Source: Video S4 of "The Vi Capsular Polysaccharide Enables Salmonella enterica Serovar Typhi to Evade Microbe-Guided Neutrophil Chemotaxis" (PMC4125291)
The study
The authors bring bacteria close to single neutrophils and film how the cells respond. They compare commensal Escherichia coli (strain Nissle 1917), Salmonella Typhimurium and Salmonella Typhi, and test what serum complement contributes.

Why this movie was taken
It is one of the serum-treatment tests. A human neutrophil, initially quiescent, is held by suction at the tip of a glass micropipette. E. coli cells are immobilized with laser tweezers (an optical trap) and brought stepwise close to it. The medium contains human serum that was heat-inactivated, a treatment that disables heat-sensitive complement proteins such as factor B. At the end of the experiment the suction is relieved to release the neutrophil. Single panel, greyscale video microscopy; no fluorescent marker is described. 381 frames; no clock or scale bar is visible in the supplied frames, and frame interval and scale are not stated.

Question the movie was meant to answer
How, if at all, does a human neutrophil respond to nearby E. coli when the serum has been heat-inactivated?

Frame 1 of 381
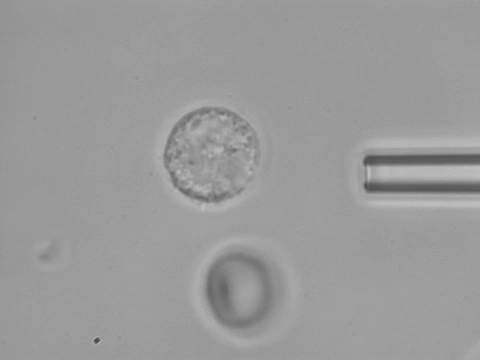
The neutrophil is at rest: its cortical actin is under even tension, which keeps the cell nearly spherical, and no pseudopod breaks its outline. Its mottled interior fits a cytoplasm packed with granules around a lobed nucleus, though the lobes cannot be made out individually. It is still free, and the suction pipette nearby is empty. The smooth, out-of-focus cell below it is probably a red blood cell. A faint, blurred body well away from the neutrophil is about the right size for a bacterium, but I cannot identify it from one frame.

In other work, bacteria in fresh serum trigger the alternative complement pathway. C3b is deposited on their surface with the help of factor B, and C5 cleavage releases C5a, which diffuses away. Neutrophil C5a receptors signal through Gi proteins, PI3K and Rac to drive actin polymerization, so the cell pushes a pseudopod toward the source before any contact. Heat inactivation should block that cloud of C5a, but it spares IgG: on yeast zymosan, heating serum to 52°C or more removed C3b deposition and neutrophil chemotaxis while IgG still bound and contact could still lead to uptake (PMC3551912). It also does not stop bacteria releasing formyl peptides, another chemoattractant.

Holding the cell with E. coli close by therefore asks whether any long-range signal remains without active complement. This round shape is the baseline: a directed protrusion would mean detection.

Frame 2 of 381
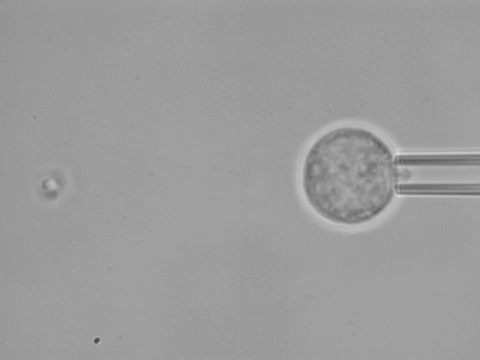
The neutrophil is now held at the pipette mouth and still looks quiescent. Suction draws only a short tongue of its surface into the bore, a little shorter than the bore is wide, while the rest stays round, about as wide as before, with no pseudopod. That fits a passive cell whose cortical tension resists the pull, with the small bulge probably supplied by slack in its folded membrane. The tongue is therefore mechanical, not a response to bacteria. The softer interior texture is at least partly a change of focus, so it is not evidence of granule rearrangement.

Because the capture happened between two frames, the recording probably skips time here. The likely red cell is no longer in view. A small blurred body well away from the neutrophil's free side may be E. coli, but its identity is unconfirmed.

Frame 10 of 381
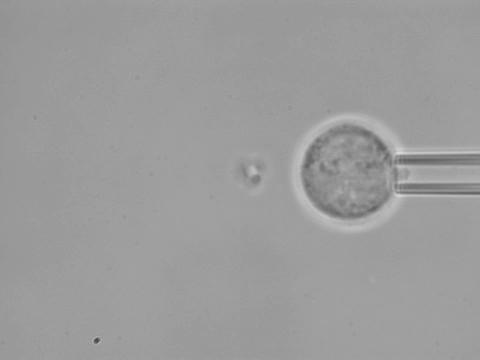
The neutrophil stays quiescent as its target is delivered. Its free side is still smoothly rounded, with no pseudopod or flattening toward the approaching body, and the tongue in the pipette has not lengthened, so cortical tension appears unchanged.

The small body waits, then crosses most of the gap and pauses less than half a cell diameter away, while the cell and pipette stay almost still. Such a directed, stop-and-go path fits transport by the optical trap rather than swimming or diffusion, which strengthens its identification as E. coli. I cannot tell whether it is one bacterium or a small cluster.

The neutrophil's granular pattern shifts gradually and the cell settles slightly on the pipette mouth. Slow rotation, focus drift or granule motion could explain this, and none of them shows activation.

This is not yet evidence that the cell fails to detect the bacteria: they have only just arrived, and any chemoattractant needs time to diffuse and trigger actin assembly. The real test is whether the cell stays round while they remain here.

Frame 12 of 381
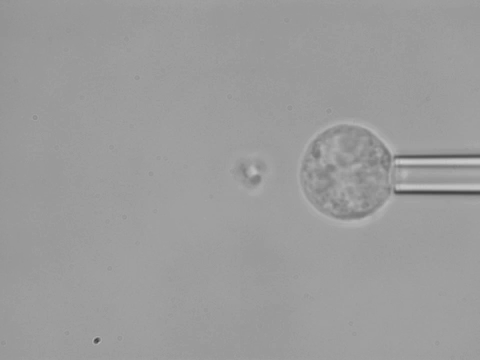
The neutrophil remains quiescent while the distance to its target is adjusted in depth. It briefly looks smaller and darker with a wide halo, then regains its former width with a thin, sharp outline. The pipette walls change in step with it, so this is a shift through focus and not contraction or swelling of the cell. The E. coli body keeps the same place and appearance throughout, as expected for bacteria held by the trap at a fixed height relative to the focal plane. The cell and bacteria have therefore moved relative to each other in height, probably to bring them level. This qualifies my earlier distance estimate, which covered only the sideways gap.

With its rim better focused, the cell shows a smooth free edge and no pseudopod toward the bacteria, consistent with an evenly tensed cortex. The coarser interior pattern probably reflects a different optical section through granules and nucleus. The tongue is now too faint to judge. Exposure is still brief, so the absence of a response remains provisional.

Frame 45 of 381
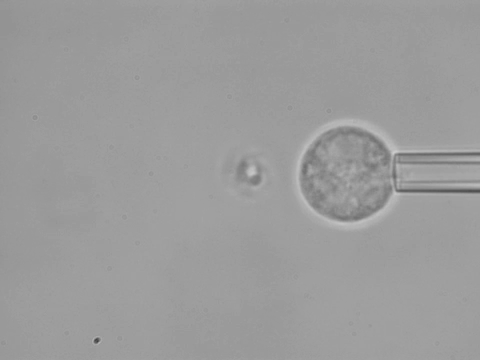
The neutrophil stays quiescent with E. coli parked beside it. Through the whole interval the bacteria hold their place, with a sideways gap a little under half a cell diameter, yet the facing side of the cell keeps the same smooth curve and the cell the same width. Nothing suggests local actin assembly: there is no pseudopod, flattening or polarization, so cortical tension probably still dominates all round.

The outline fades, then returns dark with a broad halo as the pipette walls change too, so this is another refocus or height adjustment. The shifting interior pattern cannot be separated from it.

My earlier point about diffusion needs refining: for a typical neutrophil this gap is only a few micrometres, which C5a or formyl peptides would cross in under a second. Any delay would lie in building up the signal and in the cell's own response. Continued roundness therefore favours a sub-threshold chemoattractant level, as expected with complement disabled, but the unknown frame interval and remaining height difference keep this provisional.

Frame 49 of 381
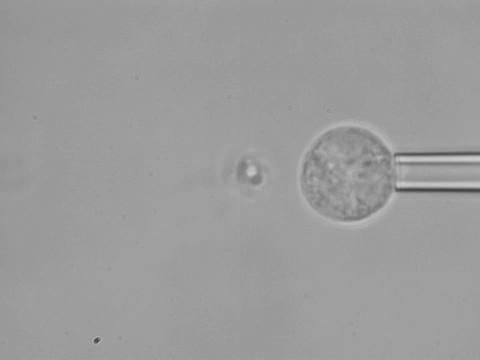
The neutrophil still shows no response to the nearby E. coli: its free side stays smoothly round, its width is unchanged, and no pseudopod forms across the gap. The bacteria hold their place in the trap.

One frame briefly brings the bore back into view. The aspirated tongue is still a rounded cap, about three-quarters of a bore width long and no longer than when the cell was first captured. In other micropipette work, leukocytes flow continuously into the pipette once suction overcomes the resistance of cortical tension (PMC10225623). The unchanged cap therefore suggests the cortex is still holding against the suction, with no sign of softening.

The cell and pipette pass through focus together several times, so their height relative to the bacteria is probably being readjusted. The changing interior texture follows this and is not granule activity. Sampling several heights makes a simple vertical mismatch a somewhat weaker explanation for the silence, but exposure time remains unknown.

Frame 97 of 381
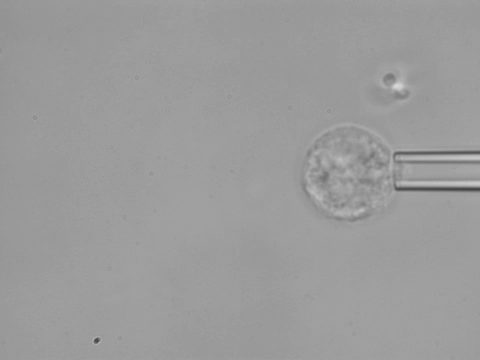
The neutrophil stays essentially quiescent even though its E. coli target is moved to a new side. The bacteria first remain in front of the free side, then are carried around to the shoulder near the pipette, probably by the trap, again a little under half a cell diameter away sideways. Neither the side they left nor the side they now face forms a pseudopod, and the cell keeps its width with only a short cap in the bore.

A chemoattractant gradient strong enough to polarize the cell should have reoriented Rac-driven actin assembly toward the new source, so silence on both sides favours a sub-threshold signal over one insensitive patch of membrane.

The margin away from the bacteria looks slightly rougher from about the time of the move. Focus may explain this; weak, undirected ruffling is possible but unproven. The target now resolves as at least two bodies, suggesting a small cluster rather than a single bacterium.

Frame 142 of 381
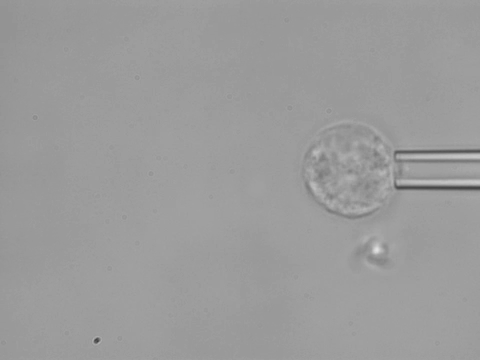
The neutrophil remains quiescent while a third part of its surface is tested. The E. coli cluster stays by the shoulder near the pipette for most of the interval, then is carried well out in front of the free side and brought in to the opposite flank, now about a third of a cell diameter away sideways, somewhat closer than before. Such a looping path fits trap transport. The cell extends no pseudopod toward any of these positions, keeps its width, and has only a short cap in the bore, so cortical tension still appears even. The newly facing flank has only just been exposed, but the long stay at the shoulder strengthens the case for too little diffusible chemoattractant, as expected if C5a production is disabled.

The rougher margin I noted earlier comes and goes with focus, so it does not support ruffling. The mottled interior keeps changing, possibly through granule motion or slow rotation, neither of which requires activation. Bacterial detection on contact remains untested.

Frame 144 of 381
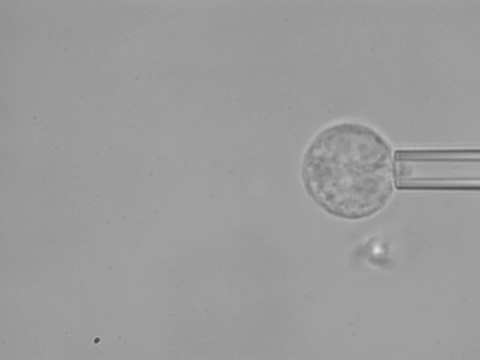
The neutrophil stays quiescent in this very short interval. The flank now facing the E. coli keeps its smooth curve, with no pseudopod, and the cell keeps its width. The bacteria have not moved, so the trap is holding them at the same sideways gap. The cell rim darkens and the pipette walls change with it in a single step, so this is another height adjustment, not contraction or a burst of cortical actin.

The new height shows the aspirated tongue clearly again: it is rounded and contains dark, textured material, probably cytoplasm rather than empty folded membrane. It is a little under one bore diameter long, about the length it had when the cell was captured, and it does not grow between the two frames where it is clear. Cortical tension therefore still seems to balance the suction after three sides of the cell have been tested.

Too little time has passed for this to add much to the case for a sub-threshold signal; what counts is whether this flank stays quiet.

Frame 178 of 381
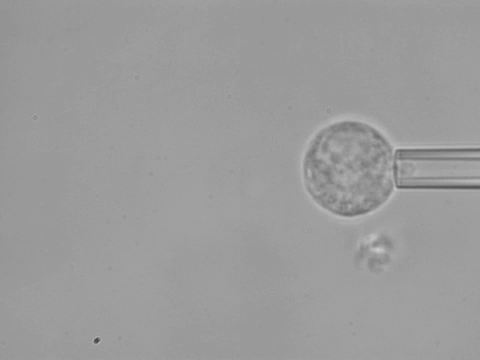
The neutrophil still does not respond to the E. coli at its newest flank. After a longer stay there, the surface facing the bacteria remains smoothly curved, the cell has not changed width, and no pseudopod has started. The aspirated tongue keeps its rounded end and is still about one bore diameter long, so the cortex shows no sign of giving way to the suction.

The target has changed more than the cell. The bacterial cluster reorients within the trap, then becomes rounder and seems to contain several bodies. A blurred body appears beside it just before this and is then gone, so the trap may have drawn in another bacterium, though tumbling of the existing cluster or focus could look the same. If the cluster did grow, it should release more formyl peptide. The cell's continued silence would then strengthen the case that, at this distance, any such signal stays below threshold without heat-sensitive complement.

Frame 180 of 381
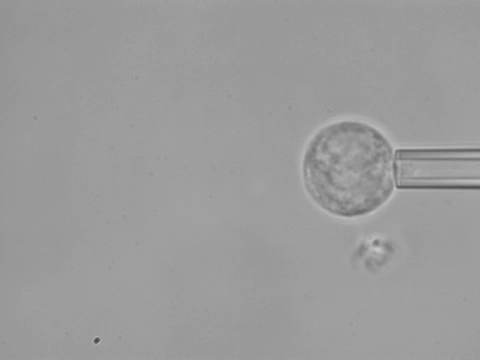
The neutrophil stays quiescent over this brief interval. Its flank facing the E. coli keeps an even curve with no pseudopod, and its width is unchanged. The cell and pipette change focus together and then nearly return, while the bacteria look the same through the first step, so this is another height adjustment. The aspirated tongue is still about one bore diameter long where it is visible, with no sign that the cortex is yielding.

The bacteria do move within the trap: a compact dark spot appears on the side of the cluster nearest the neutrophil. It may be one rod turning end-on, since traps tend to align rods with the beam, or a newly captured bacterium. Either way, the cluster is loosely held rather than a rigid clump, but the neutrophil's surface does not answer the change. The interval is too short to strengthen the case for a sub-threshold signal.

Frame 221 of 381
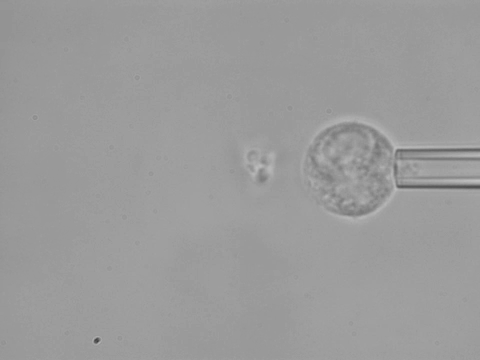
The neutrophil stays quiescent toward the E. coli as they are returned to its free side, where the test began. The trap carries the cluster from the lower flank around to the front, then parks it about a third of a cell diameter away sideways, somewhat closer than the first time. Neither the abandoned flank nor the newly facing side forms a pseudopod, and the cell's width holds. The facing margin becomes fainter and slightly uneven at the end, but similar changes have come and gone with focus, so I do not count this as ruffling.

One thing does change: the aspirated tongue creeps deeper, from a little under one bore width to a little over. It lies on the side away from the bacteria and lengthens smoothly, so slow viscous flow under suction, or a small rise in suction, is more likely than a directed response. Some cortical softening is possible.

The cluster resolves as about four bodies, which supports more than two bacteria. They keep nearly the same arrangement while parked, so my suggestion that they were only loosely held looks less secure. Even with several bacteria this close, any formyl peptide reaching the cell is apparently too little to polarize actin. A curved band inside the cell may be the edge of a nuclear lobe, seen through slow rotation or focus.

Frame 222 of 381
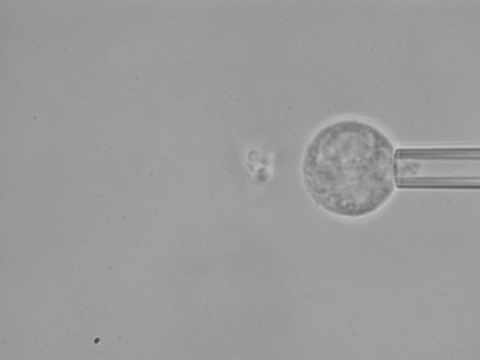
The neutrophil stays quiescent across this single-frame step, and its facing margin, which had looked faint and uneven, comes back as a continuous, smooth curve. The pipette walls change at the same moment while the bacteria look almost the same, so the cell's height was adjusted. That supports reading the earlier unevenness as focus and not as ruffling driven by local actin assembly.

The aspirated tongue is also clearer: it holds textured material, probably granule-containing cytoplasm, and is slightly longer than the bore is wide, which confirms that it has crept in since the bacteria were at the lower flank. One frame cannot show whether that creep continues. The curved band inside the cell fades with the same step but can still be traced, which remains compatible with a nuclear lobe edge without proving it.

One frame adds almost no exposure time, so the case for a sub-threshold chemoattractant signal is unchanged; it still depends on whether this side stays smooth with the cluster parked nearby.

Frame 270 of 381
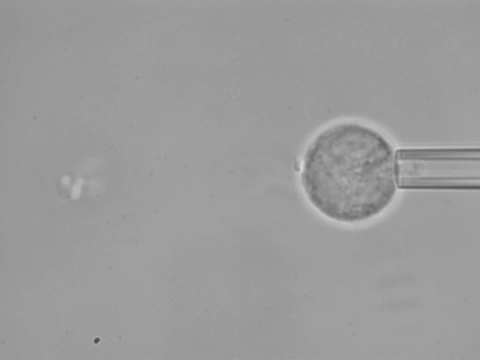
The neutrophil is now tested by contact, and at least one E. coli stays stuck to it. At first the cluster remains parked and the facing margin stays smooth, so this side too gives no long-range response. The trap then presses the bacteria against the free side three times, across a gap the cell does not reach over. The first two touches are brief. When the cluster is drawn back after the first, a slender rod trails between it and the cell and then follows it away, and nothing clearly remains on the cell. The third touch lasts longer, about eleven frames, and ends with most of the cluster moving off in one step, probably carried by the trap, while a small body stays on the surface.

Adhesion that outlasts only the longest contact suggests weak bonds that need time to accumulate. Neutrophils in heat-treated serum also sometimes needed prolonged contact to hold zymosan firmly (PMC3551912). It needs no C5a: surviving IgG could engage Fc receptors, or bacterial fimbriae could bind surface glycoproteins. Fc-receptor signalling would normally build an actin-driven phagocytic cup, but I see none yet, and the cell keeps its round shape and width. The aspirated tongue lengthens slightly more, a creep that began before contact. So binding is likely, but activation is not shown.

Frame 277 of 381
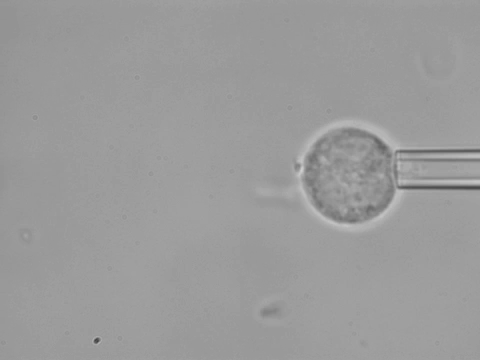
The neutrophil remains round and passive with E. coli stuck to its free side, so contact has not visibly triggered uptake. The small body keeps its place at the cell surface while the remaining cluster drifts away, loosens into separate rods and leaves the field, which supports real adhesion over trap holding. A height adjustment shows this attached body as two or more dark spots, possibly two bacteria or one rod seen partly end-on.

The same adjustment sharpens a straight rod projecting from just below that spot. It was already a faint smudge outside the focal plane, so it is probably another bacterium attached by one end; a thin membrane process is less likely but possible.

Neither site shows a cup or pseudopod. The cell's smaller, haloed look is focus, since its width returns, and where it is clear the tongue is about one and a half bore widths long, with no obvious step after contact. Binding without activation is consistent with too little Fc-receptor engagement, but uptake may simply need longer.

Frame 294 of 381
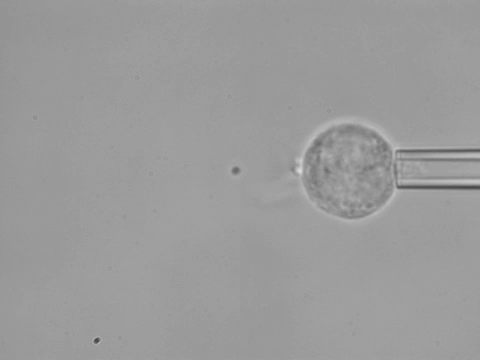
The neutrophil still does not respond to its attached E. coli. The adherent bodies stay at the same spot on the free side, but the surface beneath them neither bulges nor wraps around them, and the cell keeps its round shape and width. The aspirated tongue is faint at this height and at most creeps slightly deeper. The adherent bodies' turn from dark to bright follows focus. Continued binding without a cup further favours passive adhesion, or Fc-receptor engagement too weak to build one.

The rod-like projection below them shifts its angle while its base stays by the cell, as expected of something tethered at one end. It looks about twice as long as free rods passing nearby, however, so my single-bacterium reading is less secure: bacteria joined end to end or a pulled membrane process are possible, though free rods may be foreshortened.

Another rod passes the cell's shoulder and probably becomes the compact body now in front of the contact site, perhaps turned end-on by the trap. Its passage evokes no pseudopod, and another loose rod drifts out of the field.

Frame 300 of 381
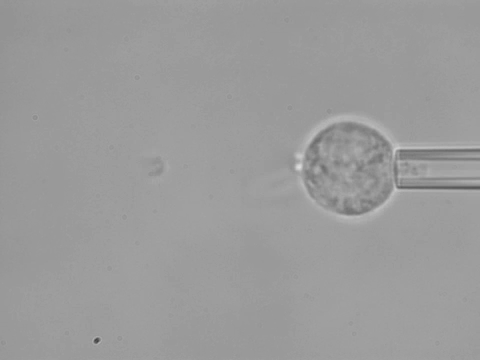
The neutrophil still behaves as a passive cell carrying bound E. coli. The two small adherent bodies stay side by side on its free side while focus repeatedly changes. The surface beneath them forms no cup or bulge, so nothing suggests that Fc-receptor signalling has recruited actin there. Where it is clearest, the aspirated tongue is about one and a half bore widths long and filled with granular cytoplasm. Focus changes hide any growth within these few frames, but the length shows that the cortex is no longer holding it at the short cap of the early recording; the cell has been flowing slowly into the bore.

The unattached bacterium lingers briefly, then moves steadily away to about one and a half cell diameters from the surface, turning from a compact spot into a rod and then blurring. This tumbling fits free drift, so my suggestion that the trap had turned it end-on looks less likely. The neutrophil does not reach after it.

The projection below the contact site stays anchored near the cell, but its outline is too faint to tell bacteria from a membrane process.

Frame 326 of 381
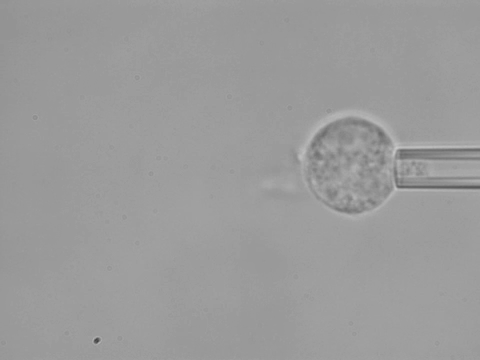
The neutrophil still shows no clear activation, though its contact site has become harder to read. The two adherent bodies keep their place for most of the interval; then, in one late step, they dim to a single small point on the margin while the facing rim and the interior texture also change. A height adjustment or slow roll of the cell explains all of these together. Early engulfment could also make the bacteria less distinct, but I see no cup rising around them, and the cell stays round. The aspirated tongue creeps slightly deeper, continuing a slow trend that began before contact, so I do not read it as a reaction to the bound bacteria.

A pale rounded area with a curved edge appears in the upper half of the cell, then vanishes at the same step, probably a nuclear lobe passing through focus.

The projection keeps swinging and ends lower, its join to the cell unclear, so my tethering at the contact site is less secure. The freed bacterium blurs out of sight without provoking a pseudopod.

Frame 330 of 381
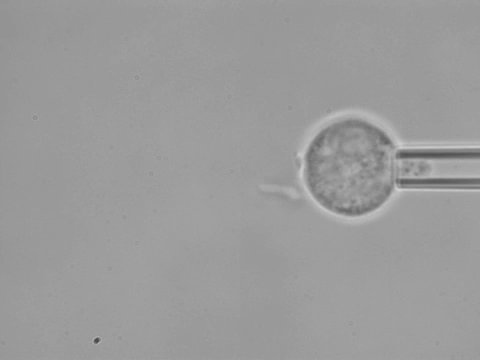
The neutrophil still has not engulfed its bound E. coli. The contact bodies that had dimmed come back within one frame, sitting outside the cell margin beside a smooth rim with no cup. The pale, probably nuclear area returns in the same step as the pipette walls change, so the dimming was focus, and the early engulfment I allowed for now looks unlikely.

The rod-like projection sharpens into a slightly bent body with a thicker end near the cell. It tilts one way and then the other while that end stays close to the margin, which favours loose tethering and passive swinging. Its length, a little under half a cell diameter, and its bend would suit two bacteria joined end to end, perhaps an incompletely separated pair, though a membrane process is not excluded.

The aspirated tongue, now clear, is about one and two-thirds bore widths long, roughly twice its length at capture. It does not change over these few frames, but overall the cell has yielded slowly to the suction. Creep of a viscous cell body, a rise in suction or a softer cortex could each explain that, and none of them is a directed response to bacteria.

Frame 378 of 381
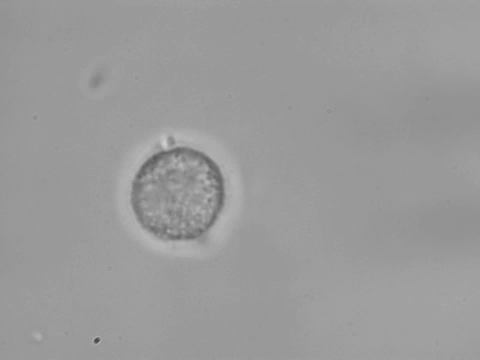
The neutrophil is released and stays round, so even several bound E. coli and the loss of suction leave it visibly quiescent. While still held, it shows no cup at the contact sites, where a row of small bodies now lines the surface and another small body lies by the base of the projection.

Its aspirated tongue first shortens by about a quarter and narrows, then leaves the bore in one step while the pipette stays sharp. Suction was therefore probably being relieved, although a contracting cortex could also draw the tongue back. The cell then goes out of focus, slips off the mouth and is out of view for several frames. It reappears free, about as wide as before, with a row of small bodies on its surface now facing a new direction, probably because it has turned. A prominent nub lies nearly opposite them, where the tongue should be, and it shrinks to an inconspicuous bump while the outline stays round. In a companion movie with Salmonella in heat-inactivated serum, the tongue leaves the pipette as just such a nub and shrinks on the free cell, so passive recoil under cortical tension is much likelier than a new pseudopod.

Persistence of the bodies through release supports firm adhesion without visible uptake. The long projection is no longer on the cell; an elongated two-part body that soon drifts out of the field may be it. A free rod passes nearby without attracting a protrusion.

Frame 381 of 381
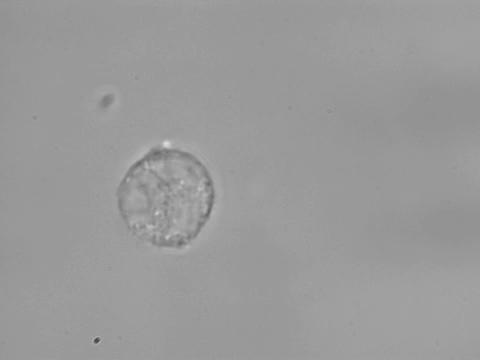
The released neutrophil ends without a pseudopod or a clear phagocytic cup, although its outline is no longer perfectly round. The former nub persists briefly as a rough spot and ends as little more than a blunt corner, which supports passive recoil of the aspirated tongue. The cell shifts sideways while its attached E. coli stay nearly in place, so it has probably rolled beneath them.

A flattened facet and a low shoulder now lie beside the contact site. Weak local actin assembly could cause them, but so could rolling, settling or a new optical section, which also reveals pale areas, probably nuclear lobes. The slightly greater width may be focus too. Early contact-triggered activity therefore remains possible. The nearby free rod tumbles without attracting a protrusion.

Overall, this cell shows no visible long-range response, as expected if heat inactivation prevents C5a production, and contact produces adhesion without demonstrated uptake. This movie alone cannot prove that complement loss is the cause, or that this cell could respond in fresh serum.

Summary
A resting neutrophil stays round because its actin cortex is under even tension. In other work, complement activation on bacteria releases C5a, which diffuses to the cell and directs actin into a pseudopod before contact. Here heat inactivation should block that signal. The neutrophil is free and round in frame 1 and held by frame 2. E. coli arrive by frame 10 and are moved around it: free side, then the shoulder near the pipette (by 97), the opposite flank (142–180) and the free side again (221). It forms no pseudopod at any position, although the target comes to contain about four bodies. The aspirated tongue stays a little under one bore width until about 180, then slowly doubles in length by 330, so the cell yields gradually to suction; this starts before contact. The cluster is pressed on the cell three times (243–246, 251–254, 256–266). Bodies clearly stay attached only after the third, without a visible phagocytic cup. The tongue shortens from about 340 and leaves the bore by 353. The released cell, seen again from 363, remains nearly round with bodies still attached; at 381 it has a slight facet and shoulder. Frame interval is unknown.

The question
Partly answered. This neutrophil shows no visible long-range response to nearby E. coli in heat-inactivated serum: the facing surface stays smooth at each tested side (frames 45–49, 97, 142–180, 221–222). On contact it binds bacteria but shows no demonstrated uptake (270–330, 378–381). In the companion movie with untreated serum, a different neutrophil sends ragged pseudopods toward E. coli at successive positions; in a companion movie with Salmonella in heat-inactivated serum the cell stays round. The contrast fits a need for heat-sensitive complement, and heated serum likewise abolished neutrophil chemotaxis toward zymosan (PMC3551912). It does not prove that factor B or C5a is the missing piece: each movie shows one cell, the untreated-serum cell is already irregular at the start, and this cell was not shown able to respond. Weak ruffling or internal signalling could escape notice, and the late facet is ambiguous.

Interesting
1. Bacteria adhere without visible engulfment, and only after the longest of three contacts (256–378). In heat-treated serum, firm adhesion to zymosan also sometimes needed prolonged contact, but uptake usually followed (PMC3551912). Fimbriae may bind surface sugars, or IgG may engage too few Fc receptors to build a cup. Adhesion is fairly sure; its mechanism is a guess. Test with timed contacts, mannose, fimbriae-deficient bacteria, Fc-receptor block and longer filming with an actin reporter.

2. The aspirated tongue doubles in length between about 180 and 330, then shortens before release. Its growth is clear; its cause is not. Slow viscous flow, changed suction or a softer cortex could produce it, and relieved suction or cortical contraction could reverse it. Test by recording pipette pressure and holding cells without bacteria.

3. A slender, slightly bent projection swings near the contact site (277–352), a little under half a cell diameter long. It is probably bacteria joined end to end: it appears where the cluster was pulled away, and a similar slender body trailed from the cluster after the first touch (247–248) and moved off freely. A membrane tether is less likely. Test with fluorescent bacteria and a neutrophil membrane dye.

4. After release, a nub opposite the attached bodies shrinks (365–381), while a facet and shoulder appear beside them. The nub is very probably the recoiling tongue, as the Salmonella companion movie shows the same. The facet could be weak contact-triggered actin assembly, rolling or focus; confidence is low. Test with actin imaging in depth, latrunculin, and release of cells without bacteria.

